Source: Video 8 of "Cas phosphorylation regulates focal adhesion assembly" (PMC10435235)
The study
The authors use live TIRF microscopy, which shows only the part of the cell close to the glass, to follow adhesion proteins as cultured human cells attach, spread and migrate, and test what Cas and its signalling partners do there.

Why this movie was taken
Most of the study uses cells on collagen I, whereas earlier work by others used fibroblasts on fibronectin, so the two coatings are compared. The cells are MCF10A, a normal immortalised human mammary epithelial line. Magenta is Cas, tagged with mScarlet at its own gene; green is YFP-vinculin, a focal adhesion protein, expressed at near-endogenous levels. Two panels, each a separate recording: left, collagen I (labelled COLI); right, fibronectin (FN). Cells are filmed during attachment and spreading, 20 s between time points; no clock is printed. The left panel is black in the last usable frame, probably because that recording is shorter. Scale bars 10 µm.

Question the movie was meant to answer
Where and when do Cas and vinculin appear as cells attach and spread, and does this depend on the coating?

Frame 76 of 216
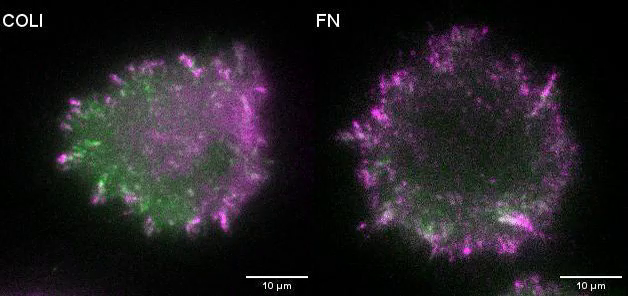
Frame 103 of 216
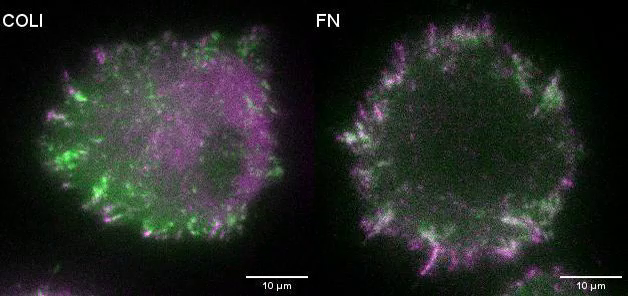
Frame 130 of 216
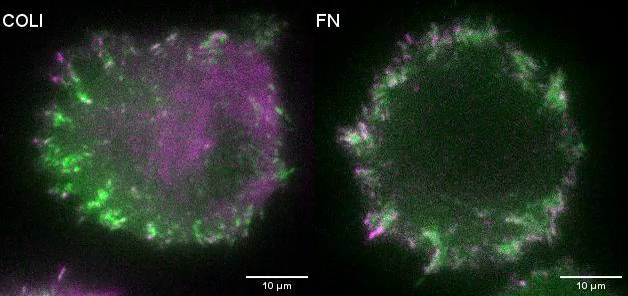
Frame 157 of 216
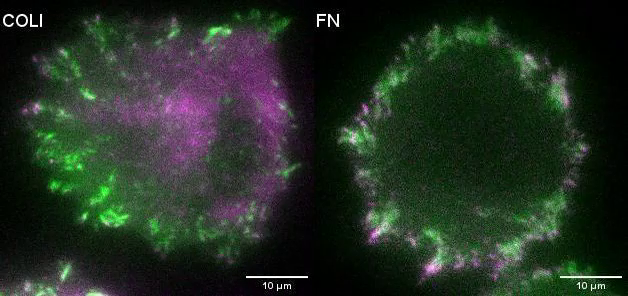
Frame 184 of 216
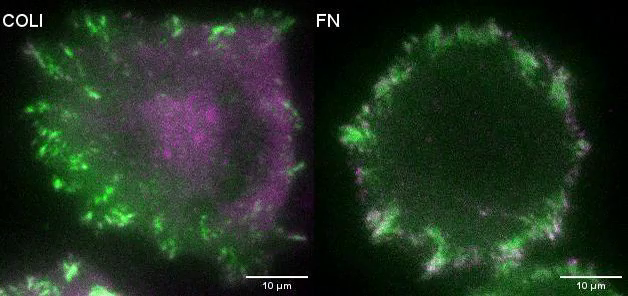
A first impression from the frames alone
On collagen, adhesions lose Cas while plentiful Cas persists a few micrometres away. From about frame 76 to 208, adhesions on the margins become vinculin-rich while the interior and one side of the same cell keep strong Cas signal. Short adhesions on the Cas-rich side are also vinculin-rich by frames 103-134, although the diffuse Cas beside them is among the brightest in the cell. Because Cas in fibroblast adhesions is known to exchange within seconds, bleaching or a shortage of Cas should not deplete adhesions selectively. The inference is that adhesions lose Cas-binding capacity, or that Cas is removed or degraded locally, as they mature. The fibronectin cell shows no comparable interior pool: its Cas falls at the rim and in the dim centre alike, so local loss is harder to separate from bleaching there.

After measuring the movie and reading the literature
Maturing adhesions lose Cas while nearby Cas remains
In one cell on collagen, attachment sites lost about half of their Cas while keeping vinculin, and in 66 of 76 sites they lost it relative to the Cas beside them; the paper already reports Cas leaving before vinculin, and in other cells the relative loss appeared in only about a quarter to just over half of the sites.

The strong selective loss is a one-cell result: none of eight other panels from five movies repeats it. The tests that would give its cause, Cas FRAP, a non-binding mScarlet, a bleaching control and unsaturated degradation inhibition, could not be run.

In the main collagen cell the loss is real. I tracked 76 vinculin-positive adhesions that lasted at least 4 min. Between their first and last four time points, Cas above local background fell to a median of 0.49, vinculin excess stayed at 0.99 and Cas just outside stayed at 1.02. Adhesion-to-adjacent Cas fell in 66 of 76, including 25 of 28 on the right side singled out by the first reader. The stated refutation, a flat ratio, is not met. Saturation is negligible, a higher threshold agrees in 64 of 70, and simulated colour compression gives a small false gain, not a loss.

Some of the fall is shared. Newly made contacts dim to about 0.6 over the recording and interior Cas falls to about 0.7. In one frame, contacts older than 10 min carry 13 grey levels of Cas excess against 37 in the newest, which argues against bleaching alone. But the gradient is steepened by pixel selection and edge position, weakens by the end, and is absent for Cas on fibronectin. Rapid exchange is known from fibroblasts (12.7 s), not MCF10A.

The interior Cas is diffuse with a nucleus-shaped shadow, so I infer mainly cytosol seen deep. It shows that the cell is not out of Cas, but not how much Cas lies at the membrane. The right rim is not uniformly among the brightest regions: an edge box reads 33-53 against 107 near the nucleus at frames 103-130.

Elsewhere the ratio fell in 20-57% of adhesions: Video 7 siCtrl 21/43, siCrkL 10/51, DMSO 30/61; Video 9 43/80; Video 3 24/42; Video 1 58/105; Video 10 42/120 and 29/117, heavily saturated. The fibronectin cell is flat at 23/47. This is one extreme cell, not a collagen effect.

The paper already states that vinculin 'remained after Cas departed' and that Cas declines in the second step, shows it in one plotted adhesion and a model, and proposes CRL5-SOCS6 feedback. What is left as new is the comparison with adjacent Cas in one cell. Unbinding, lost binding sites and degradation remain unseparated.

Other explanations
(1) Bleaching or global Cas decline alone: about 10%. For: young contacts dim too and the interior falls. Against: adjacent Cas is level and old contacts are dimmer in the same frame. No bleaching control exists.
(2) Cytosolic haze or cell thickening beside adhesions, flattering the adjacent value: about 15% as main cause of the ratio fall. For: interior falls to about 0.7 while adjacent holds 1.02, and the right rim box rises 19 -> 81. Against: the background-subtracted excess itself halves.
(3) Degradation by CRL5-SOCS6 instead of unbinding: about 15%, nested in the best explanation, untested. Author response image 2 shows vinculin-minus-Cas disassembly delay about 157 -> 87 s after SOCS6 siRNA (read from plot); its accompanying text was not found. Video 10 Cas excess 0.76 (siCtrl) versus 1.19 (siSOCS6), but 50% of early siSOCS6 adhesion pixels are saturated: no test.
(4) Chroma compression: <3%; simulated, wrong direction.
(5) Collagen versus fibronectin: one cell each; not supported, since collagen cells in V3, V7 and V9 resemble the FN cell.

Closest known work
Nearest: PMC10435235 (source; opened, passages): same event, Cas leaves while vinculin stays. Left as new: only the comparison with adjacent Cas, in 1 cell (66/76 adhesions), not repeated in 8 panels. PMC5092051 (opened, passages): SOCS6/Cullin 5 act on phospho-Cas in leading-edge adhesions; same candidate mechanism, readout is adhesion turnover. PMC3901934 (opened, passages): CAS-Venus t1/2 5-13 s in fibroblasts; vinculin and FAK binding slow it, which predicts retention, opposite to what is seen here. PMC2956669 (search abstract only): Cas signalling and adhesion disassembly. PMC12201949 (search abstract only): p130Cas condensates bud from adhesions.

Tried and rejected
Codec chroma bleed (rejected by simulation); saturation in the main movie (negligible); threshold dependence (same result); bleaching as sole cause (disfavoured, not excluded); substrate effect (not supported). Video 10 as a SOCS6 test (rejected for saturation; its tracks were capped at 120 and its siCtrl crop includes part of a neighbour). A check gave no output and was replaced by a check. V9 DMSO top, V9 drug panels and V7 siCrk, double-knockdown and eCF506 panels were viewed but not measured. Videos 2, 4, 5 and 6 were not opened.

